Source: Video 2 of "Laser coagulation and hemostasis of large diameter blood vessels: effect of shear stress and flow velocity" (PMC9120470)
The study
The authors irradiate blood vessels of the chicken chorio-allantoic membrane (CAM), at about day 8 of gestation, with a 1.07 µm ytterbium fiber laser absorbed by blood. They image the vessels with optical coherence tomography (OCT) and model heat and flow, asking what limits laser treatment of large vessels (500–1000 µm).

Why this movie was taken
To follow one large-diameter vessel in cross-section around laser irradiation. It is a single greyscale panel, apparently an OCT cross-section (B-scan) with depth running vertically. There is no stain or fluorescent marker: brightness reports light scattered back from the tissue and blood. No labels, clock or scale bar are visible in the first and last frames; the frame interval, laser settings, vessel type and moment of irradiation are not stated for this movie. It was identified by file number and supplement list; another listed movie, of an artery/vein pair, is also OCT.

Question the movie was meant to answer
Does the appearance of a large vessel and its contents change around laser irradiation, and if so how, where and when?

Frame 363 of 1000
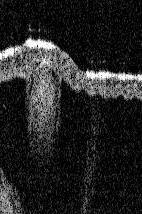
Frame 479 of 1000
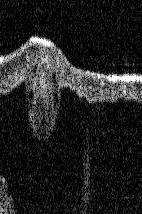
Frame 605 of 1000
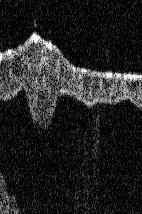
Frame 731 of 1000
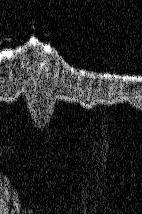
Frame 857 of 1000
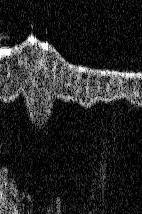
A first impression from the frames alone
Blood comes to rest from the wall and roof inward over many frames, leaving an unsettled central strand. Seen (notes' frame-to-frame comparison, not recoverable from the sparse sheets): blood renews its fine scattering nearly everywhere until about frame 500. Repetition then appears under the roof and along the flanks from about frame 520, steepens near 620 and dominates by about 700, while the nearby membrane does not steady in step. Known: laser coagulation by direct heating is expected during or soon after exposure. Inference: if the early disturbance near frame 92 was the exposure, this slow centripetal arrest looks more like a secondary process, such as a growing mural clot, red-cell packing or falling perfusion, than direct heat-setting. The surviving strand could be a residual channel or later recanalisation route. If the exposure came later, or the plane slid onto a treated stretch, the delay disappears. Coagulation is the authors' label for this movie; the radial order and slow timing are the possible new part.

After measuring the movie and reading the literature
Lasered vessel narrows, then its edges steady first
In one scanned vessel, about 300 to 400 frames after the laser the bright contents shrink away, and about 100 frames later the sides of the collapsed vessel become still while a thin central strand keeps changing; whether this is clotting, stopping flow or settling tissue is untested.

What could not be tested comes first: one vessel in one movie, no clock, no laser log, no Doppler signal and no histology; the only other OCT movie would not open. Cause is therefore inference.

What is seen. The vessel's contents renew their speckle at the chance floor from about frame 100 to 480. The flanks rise slowly, then jump at about 621-625 and reach 0.69 by 701-780, while the central strand stays at 0.33. The jump is the largest in frames 341-980 and holds in both flanks and at all three analysis settings. The strand is not dim signal, because tissue of similar brightness correlates far better.

Is it the vessel or the whole tissue? Mixed, but mainly the vessel. Left membrane shares the half-rise frame and correlates at 0.97 with the flanks, which first suggested shared settling. Further testing went against that reading. Five of seven membrane patches do not step; the two that do step about half as much; detrended agreement is 0.44-0.50 at best; and the flank step survives membrane subtraction (+0.16 against a spread of 0.05). The first reader's membrane statement is largely right. The roof, however, rises gradually without a clear step, so arrest 'from the roof' is weak.

What changes the meaning is what came before. Averaged frames show the bright contents shrinking to a strand, chiefly at 420-520, as the vessel bottom rises about 20 pixels. By the jump, the flank zone is probably wall, perivascular tissue or collapsed lumen rather than the former blood column. A closed vessel would show still sides and a changing middle without a clot growing inward. Yet the vessel goes on narrowing slightly after the jump, so the jump is not just the end of contraction. Settling wall, stopping residual flow and clot remain unseparated.

The paper settles much of the timing. Views in Fig. 4A match the start, the bulge near frames 99-115 and the end, labelled before laser, during irradiation, and successful hemostasis with the vessel collapsed downstream. Exposure at 500-620 is thus very unlikely, and the reader was right that the late change is secondary. The collapse is the authors' own finding; the late steadying and strand are not described in what I read.

Earlier Doppler OCT in laser-treated chick vessels already reported loss of the hourglass pattern, constriction and partial seals. What is left is a time course and a possible residual strand in a vessel shown as sealed. Scattering tails or diffusing stagnant blood could explain that strand. Fixed-plane Doppler OCT with a logged pulse and histology would decide.

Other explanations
1. Secondary mural clot, red-cell packing or falling flow advancing inward (the first reader's reading), about 20%. For: vessel-selective step, flank then zone between about 14 frames later, core last, all hundreds of frames after exposure. Against: bright contents have left the flanks about 100 frames earlier; roof does not step; no test of clot.
2. Shared tissue or out-of-plane motion ending, or plane drift, as the main cause, about 15%. For: 2 of 7 membrane patches step, the membrane is decorrelated after exposure, |dy| falls after 620. Against: 5 of 7 patches do not step; the flank step survives subtraction.
3. Direct heat-setting at an exposure near 500-620: under 3%, since Fig. 4A views match exposure near 91-113.
4. Surface glints or low signal, about 2%. Streaks make false high columns at 581-599, but no air streak exceeded threshold at kept frames 585-643, there is no excess below the tissue (0.25-0.28) and brightness matching holds.
5. Stagnant but unclotted blood in frames 100-480, renewing speckle by diffusion: open and compatible with the above, because correlation at the floor cannot rank speeds.

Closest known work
Nearest: PMC7061233 (opened in passages), Doppler OCT of chick CAM vessels before and after thulium laser. Same: loss of the hourglass ('lemniscate') pattern, uniform mass, constriction, and 'partial seal' with reduced flow area. Differs: pre and post scans only; it names imaging during irradiation as future work. Left as new: the delayed time course and a strand that outlasts the steadying of the flanks, in one vessel.
PMC9120470 (opened): the collapse.
PMC8785979 (opened): multiple-scattering tails beneath vessels; a review of artefacts.
PMC4894600 (opened): OCT correlation maps in laser-treated ex vivo retina; no blood arrest.
PMC5542647 (not opened; title and opening only): speckle fluctuation during clotting in cartridges.
Barton et al. 2001, OCT of photothermal vessel coagulation, appears in the supplement's references; not read, so a lead only.

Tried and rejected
My first conclusion, that the flanks simply settled with the left membrane, was narrowed: 5 of 7 membrane patches do not step and detrended agreement is only moderate. Duplicate frames: none. Low signal and glints as cause of the strand: rejected. Correlation-threshold lumen width: unreliable at 441-620 because reference tissue is only 0.33-0.50. One run failed part-way on an empty bin and was repeated without the streak filter. Not run or impossible: pulsatility (no frame rate), Doppler, out-of-plane motion, histology, Movie S3, supplementary images. Searches for perivascular lymphatics and an hourglass paper gave nothing usable.

